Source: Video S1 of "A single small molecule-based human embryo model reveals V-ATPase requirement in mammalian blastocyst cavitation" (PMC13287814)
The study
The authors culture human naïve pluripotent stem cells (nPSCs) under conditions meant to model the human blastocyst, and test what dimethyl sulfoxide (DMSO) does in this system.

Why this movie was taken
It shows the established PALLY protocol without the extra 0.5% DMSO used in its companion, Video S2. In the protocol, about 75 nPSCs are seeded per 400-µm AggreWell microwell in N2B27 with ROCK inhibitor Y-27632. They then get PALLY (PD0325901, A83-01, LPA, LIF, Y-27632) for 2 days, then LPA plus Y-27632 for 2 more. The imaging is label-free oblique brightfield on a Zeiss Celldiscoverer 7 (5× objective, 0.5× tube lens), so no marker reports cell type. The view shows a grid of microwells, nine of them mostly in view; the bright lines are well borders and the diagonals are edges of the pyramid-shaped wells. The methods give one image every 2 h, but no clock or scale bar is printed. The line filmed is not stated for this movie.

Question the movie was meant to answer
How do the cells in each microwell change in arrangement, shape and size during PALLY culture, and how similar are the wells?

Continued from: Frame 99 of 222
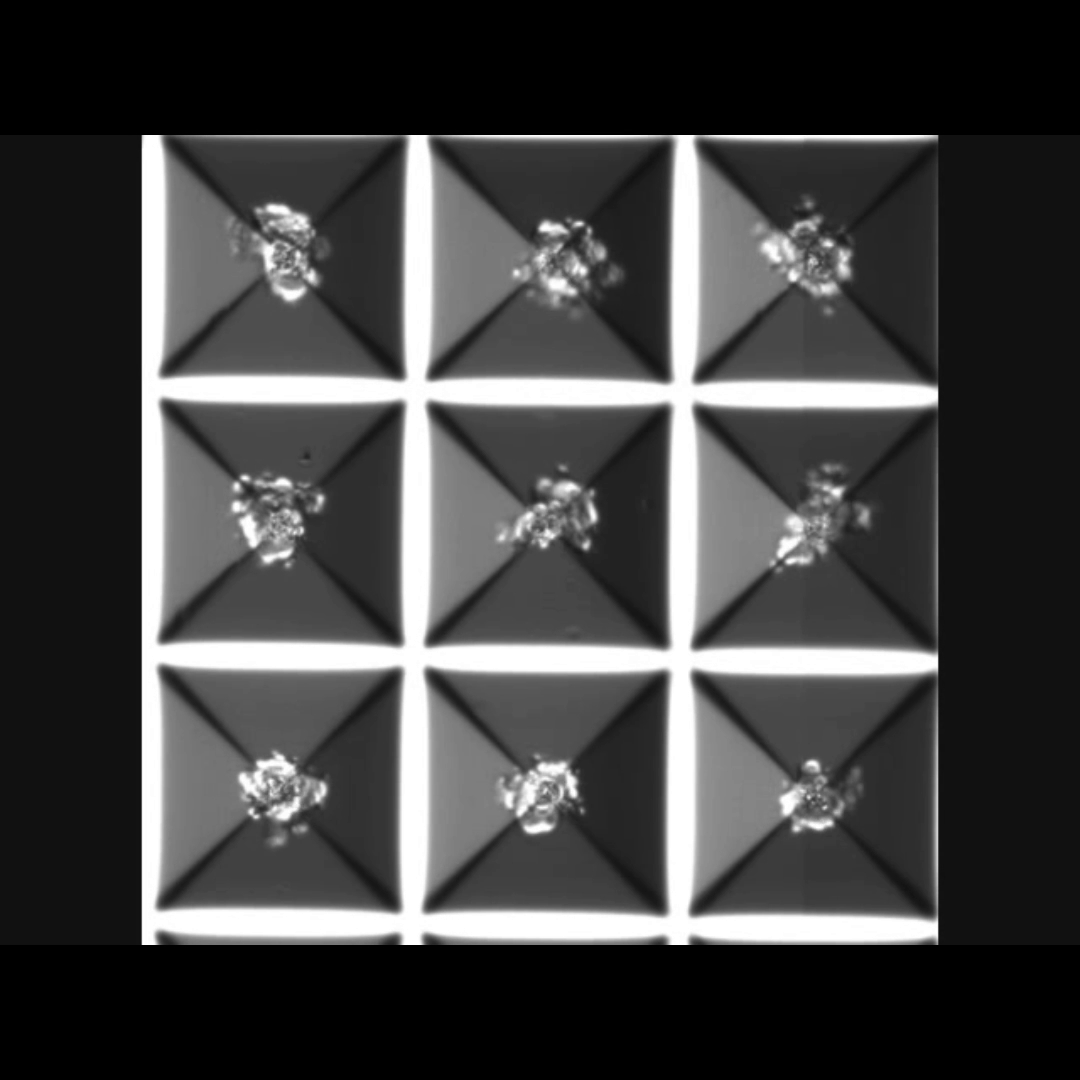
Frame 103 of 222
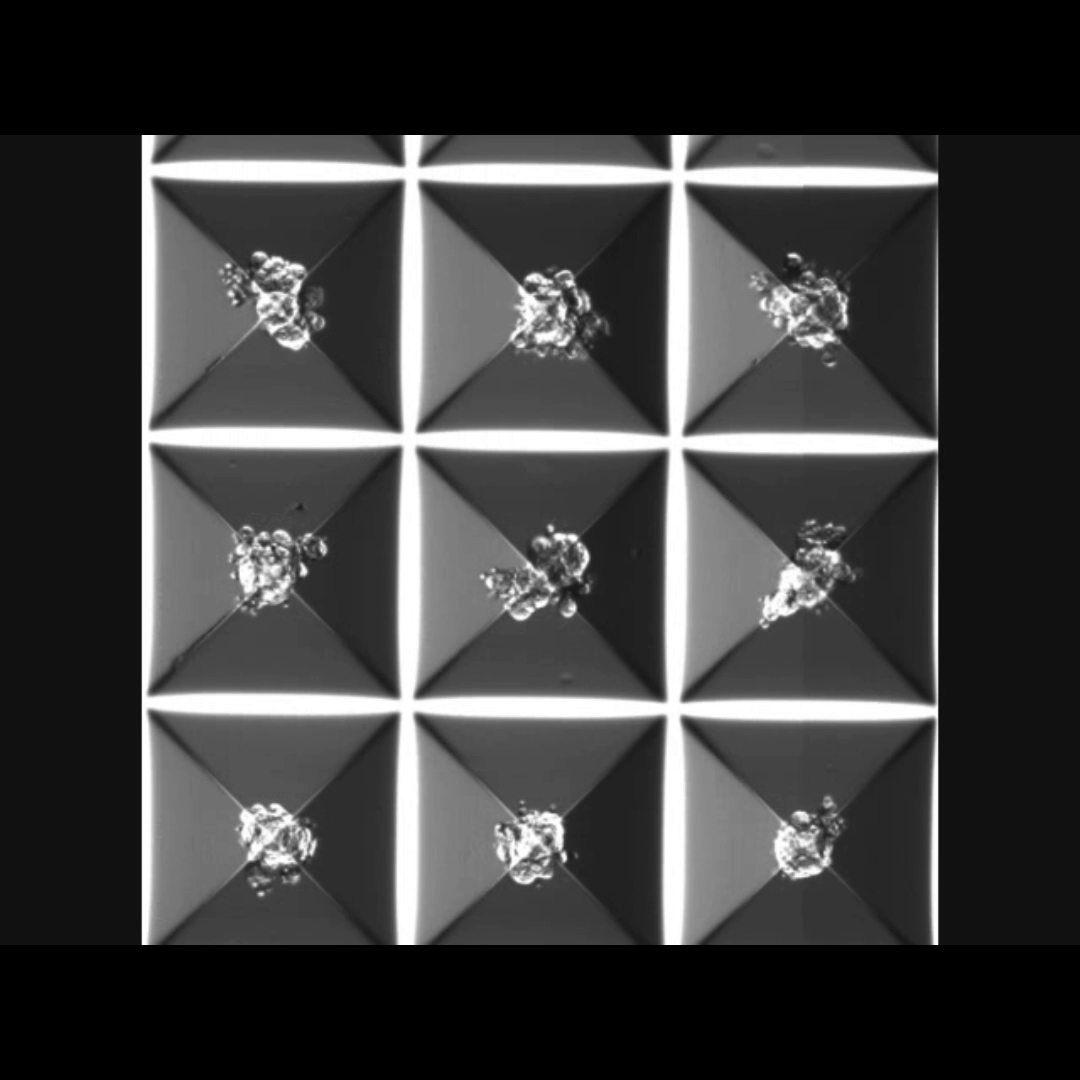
Cohesive cores survive while weakly attached material is displaced, as the culture is probably interrupted for another medium change. The whole grid shifts and comes into sharper focus in one step, about 18 h of imaging after the earlier jolt. Which change this was cannot be seen. In published PALLY work, cells may aggregate for up to 24 h before PALLY, which is then refreshed daily until the switch to LPA plus Y-27632 (PMC8791832), so a refresh is as possible as the switch. Even a switch, which would release MEK-ERK and TGF-β/Nodal signalling, would take longer than this to change fate or tissue, so the rearrangement is more likely mechanical.

The central aggregate now has a rounded lobe beside a granular arm on the slope, and the middle-right one stays elongated with a separate clump above it. The middle-left and lower-right cores look rounder, with loose cells to one side.

The sharper focus reveals distinct rounded bodies at many edges, so some bands and bright rims I described earlier may have been defocused bodies of this kind. The central lobe's curved rim encloses textured material, not a convincing cavity.

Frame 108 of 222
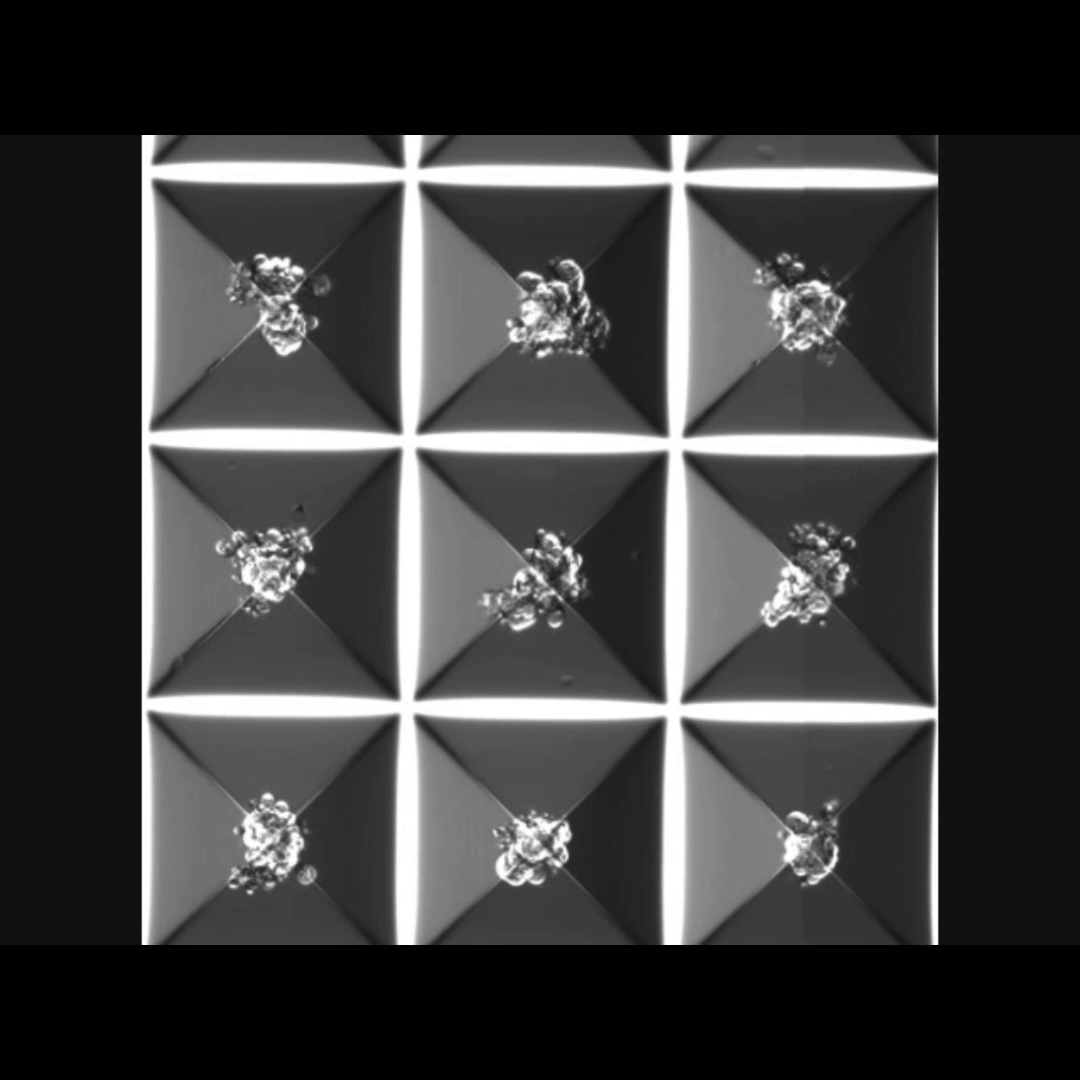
The aggregates are rearranging again rather than sealing, and because the cells hold still and then all change at once, this is probably a single 2 h imaging step. The central aggregate's rounded lobe resolves into a knobbly cluster of smaller bodies, so its curved rim was not a stable epithelium. The middle-right aggregate keeps its length but broadens as its separate clump closes up with the main mass, probably by settling and remaking cadherin contacts after handling.

Elsewhere, the upper-right core becomes rounder, while the upper-left one pinches into two groups joined by a narrow waist. Rounded lobes bulge from the upper-middle and lower-middle aggregates, as expected where contacts are weak and ROCK inhibition limits cortical tension, although rotation could also expose them. The smoothest, on the lower-middle aggregate, is about 45 µm across, too large for one cell, so it is a cell group or possibly a small vesicle. The lower-right core now has a smooth curved edge on one side, but this covers only part of it and encloses no convincing cavity. A fate response to the probable medium change cannot be read from such a short step.

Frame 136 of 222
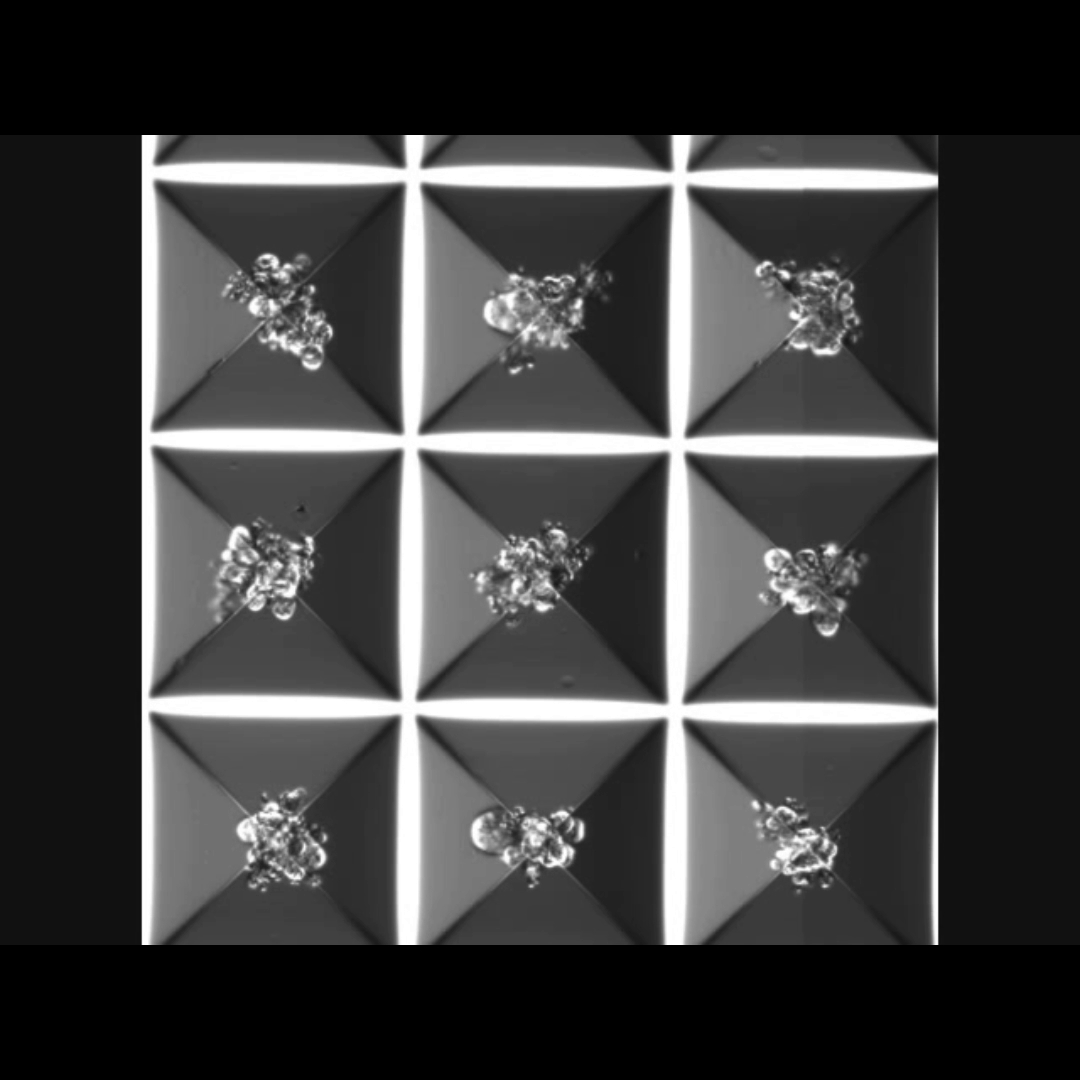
Two aggregates may now be starting to trap fluid. In the lower-middle well, a lobe already bulging at the start keeps its identity as the aggregate turns, and enlarges into a smooth, thin-rimmed sphere. The upper-middle aggregate later gains a similar lobe. Measured against the 400-µm wells, the larger lobe is roughly 60 µm across, too big for a single cell, so a small epithelial vesicle is likely. In other blastoid work, polarised trophectoderm-like cells seal with tight junctions, and Na⁺/K⁺-ATPase draws water inward. Without markers, a swollen, dying patch or a solid lobe remains possible, and neither lobe encloses the rest of its aggregate.

By the same scale, many bulges I called rounded cells earlier are probably small vesicles or groups of cells, since they span about 25–40 µm.

The other aggregates turn and regroup without an equally clear sphere. The central one gathers into a knobbly mass, while the upper-left one stays elongated. Any cavitation is therefore asynchronous between wells.

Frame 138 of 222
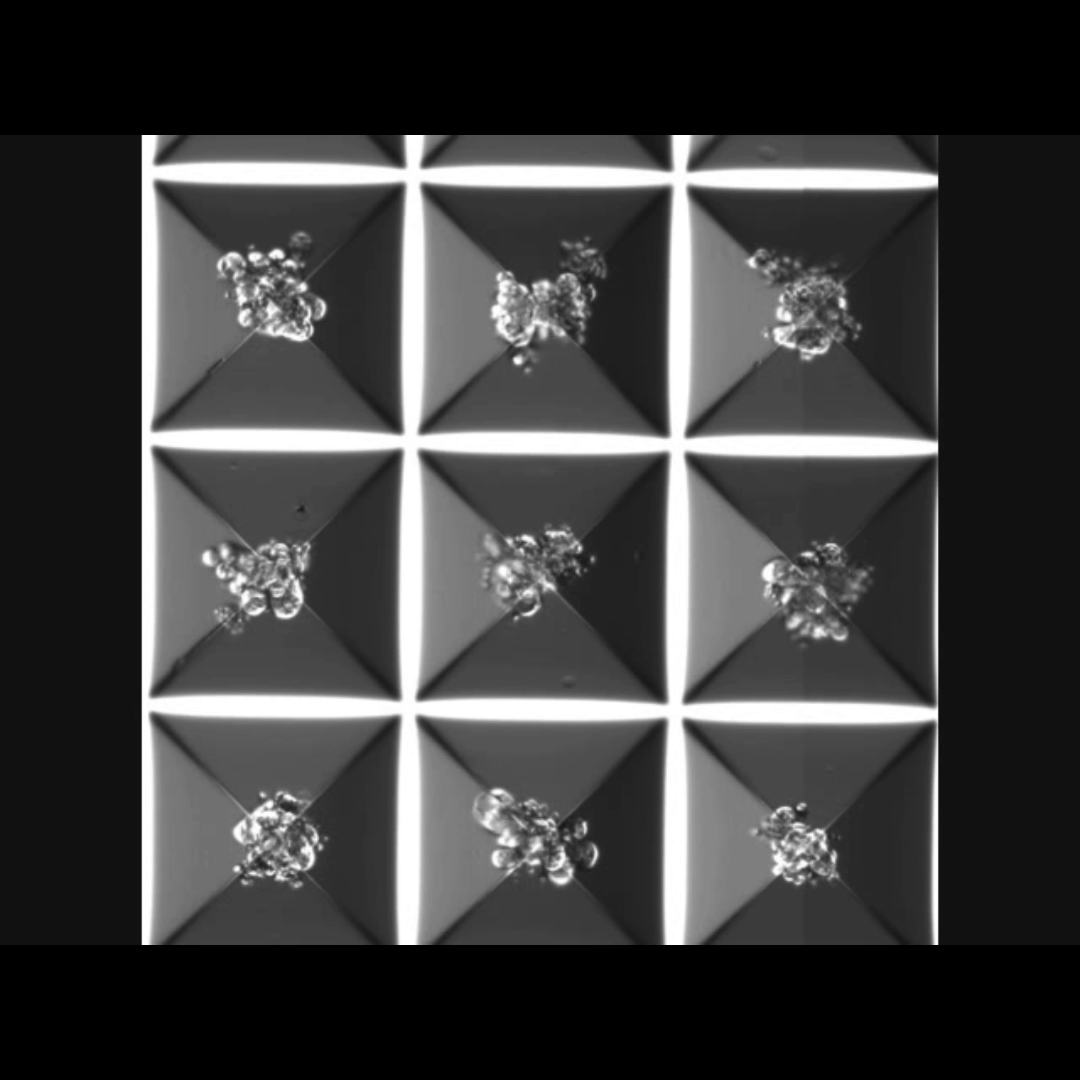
The lower-middle vesicle has probably survived another rearrangement, whereas the upper-middle one is now doubtful. In the lower-middle well, a thin-rimmed lobe, still far larger than a single cell, shifts a short way round its aggregate while smaller lobes fan out opposite. Keeping its rounded form through that move fits a sealed, fluid-filled epithelium, though a swollen dying patch is not excluded. The upper-middle lobe is replaced by two knobbly wings around a notch, which weakens my reading of it as trapped fluid. It may have leaked and collapsed, as cavities do in blastocysts when junctions open, or simply rotated out of view.

All wells change in one step, probably 2 h, and then hold still, with the grid fixed. The upper-left aggregate shortens and broadens, the middle-left one pushes a chain of rounded lobes onto the slope, and the central one opens again into a blurred lobe beside a granular clump. Cohesion therefore still limits most wells, with no single enclosing layer.

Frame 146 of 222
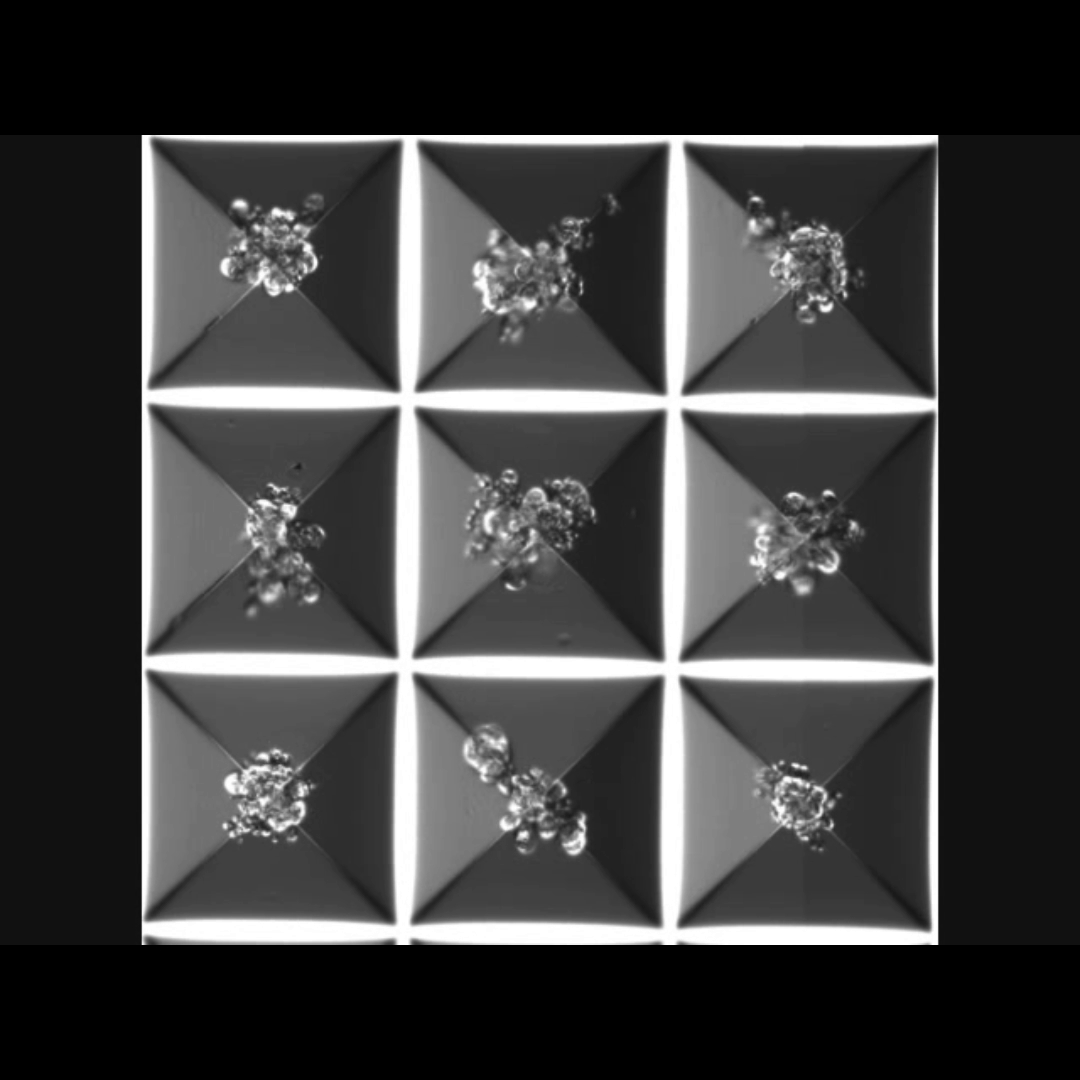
The aggregates are probably forming small, local vesicles rather than one shared blastocyst-like cavity. In the lower-middle well, the persistent lobe survives a jolt that shifts the whole grid, probably plate handling for another medium change, then becomes a rounded body joined to its core by a narrow neck. Its survival strengthens the case for sealed, fluid-filled tissue, although texture inside means it may also hold cells, and it is budding away instead of enclosing the core. This exchange is as plausible a time for the switch to LPA plus Y-27632 as the last one, and nothing in the frames tells them apart.

The central aggregate spreads and shows a faint, smooth-edged, almost clear bulge at its margin, far larger than a cell. This could be a second thin-walled vesicle or a swelling around dying cells; it is fainter after the next rearrangement, so its seal is uncertain. The upper-middle aggregate briefly shows a smooth lobe, then turns knobbly again.

Cohesion still varies: the middle-left aggregate contracts, then extends lobes up the slope away from the pit, while the lower-right one stays small. With ROCK inhibited, weak cortical tension probably lets each epithelial patch seal separately.

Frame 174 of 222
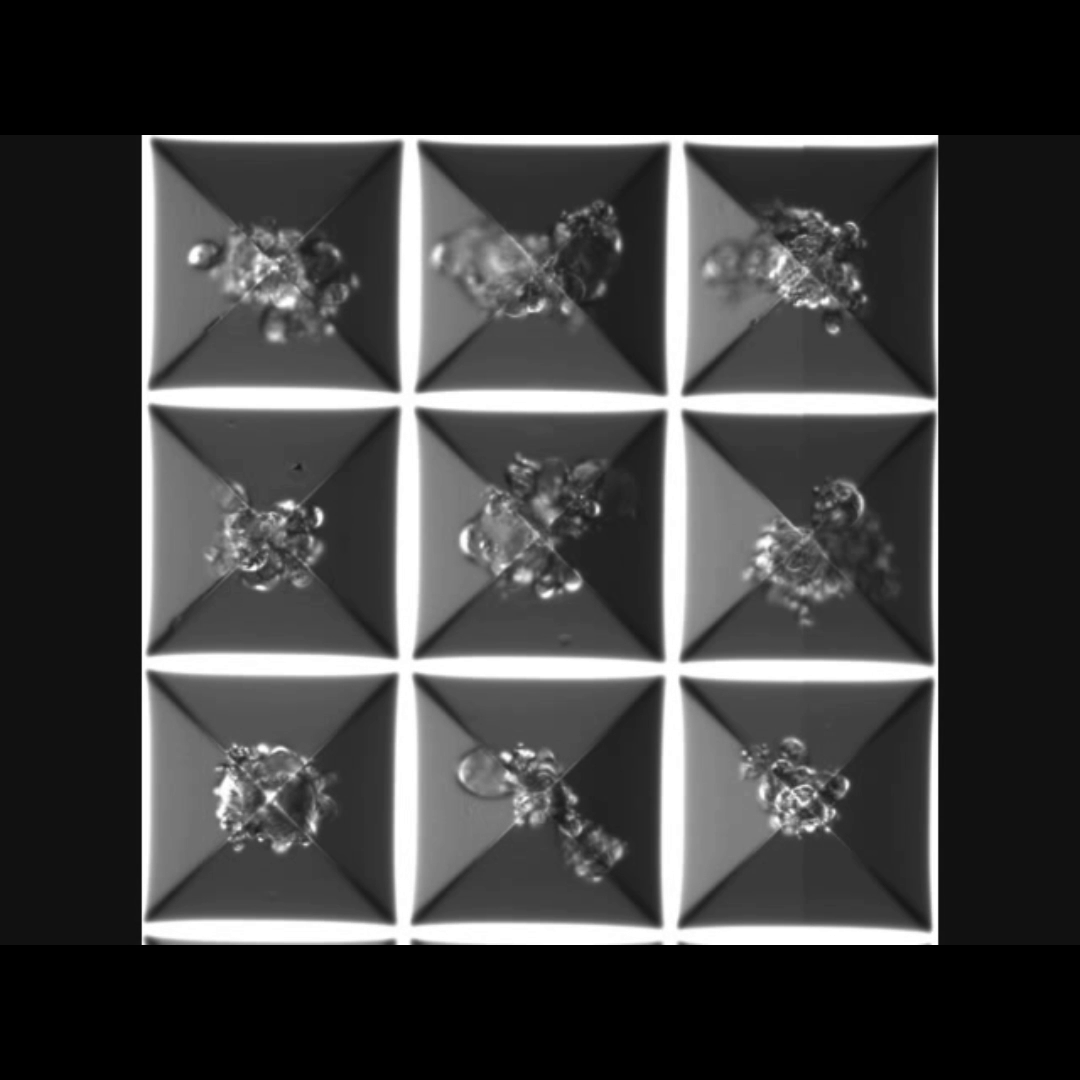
Several aggregates are now probably swelling with fluid. In the lower-middle well, the persistent lobe becomes a smooth, almost clear, thin-walled sphere, roughly 75-90 µm across by the well scale, which makes a pumping, sealed epithelium much likelier than a solid or dying lobe. It looks large and clear, then much smaller, then large again within a few imaging steps, so it may leak and refill, although rotation could also hide it.

The lower-left aggregate broadens late into a rounder, translucent body with the pit's edges visible through it. This may be a cavity spanning much of the aggregate, so my account of only small local vesicles was probably too narrow. The central and upper-middle aggregates also gain wide translucent compartments. Pumping explains late swelling with clearing better than proliferation, though flattening could contribute.

The response remains uneven: the middle-left aggregate spreads and then gathers back in, the middle-right one loosens into ragged clumps, and the lower-right one stays small and lobed.

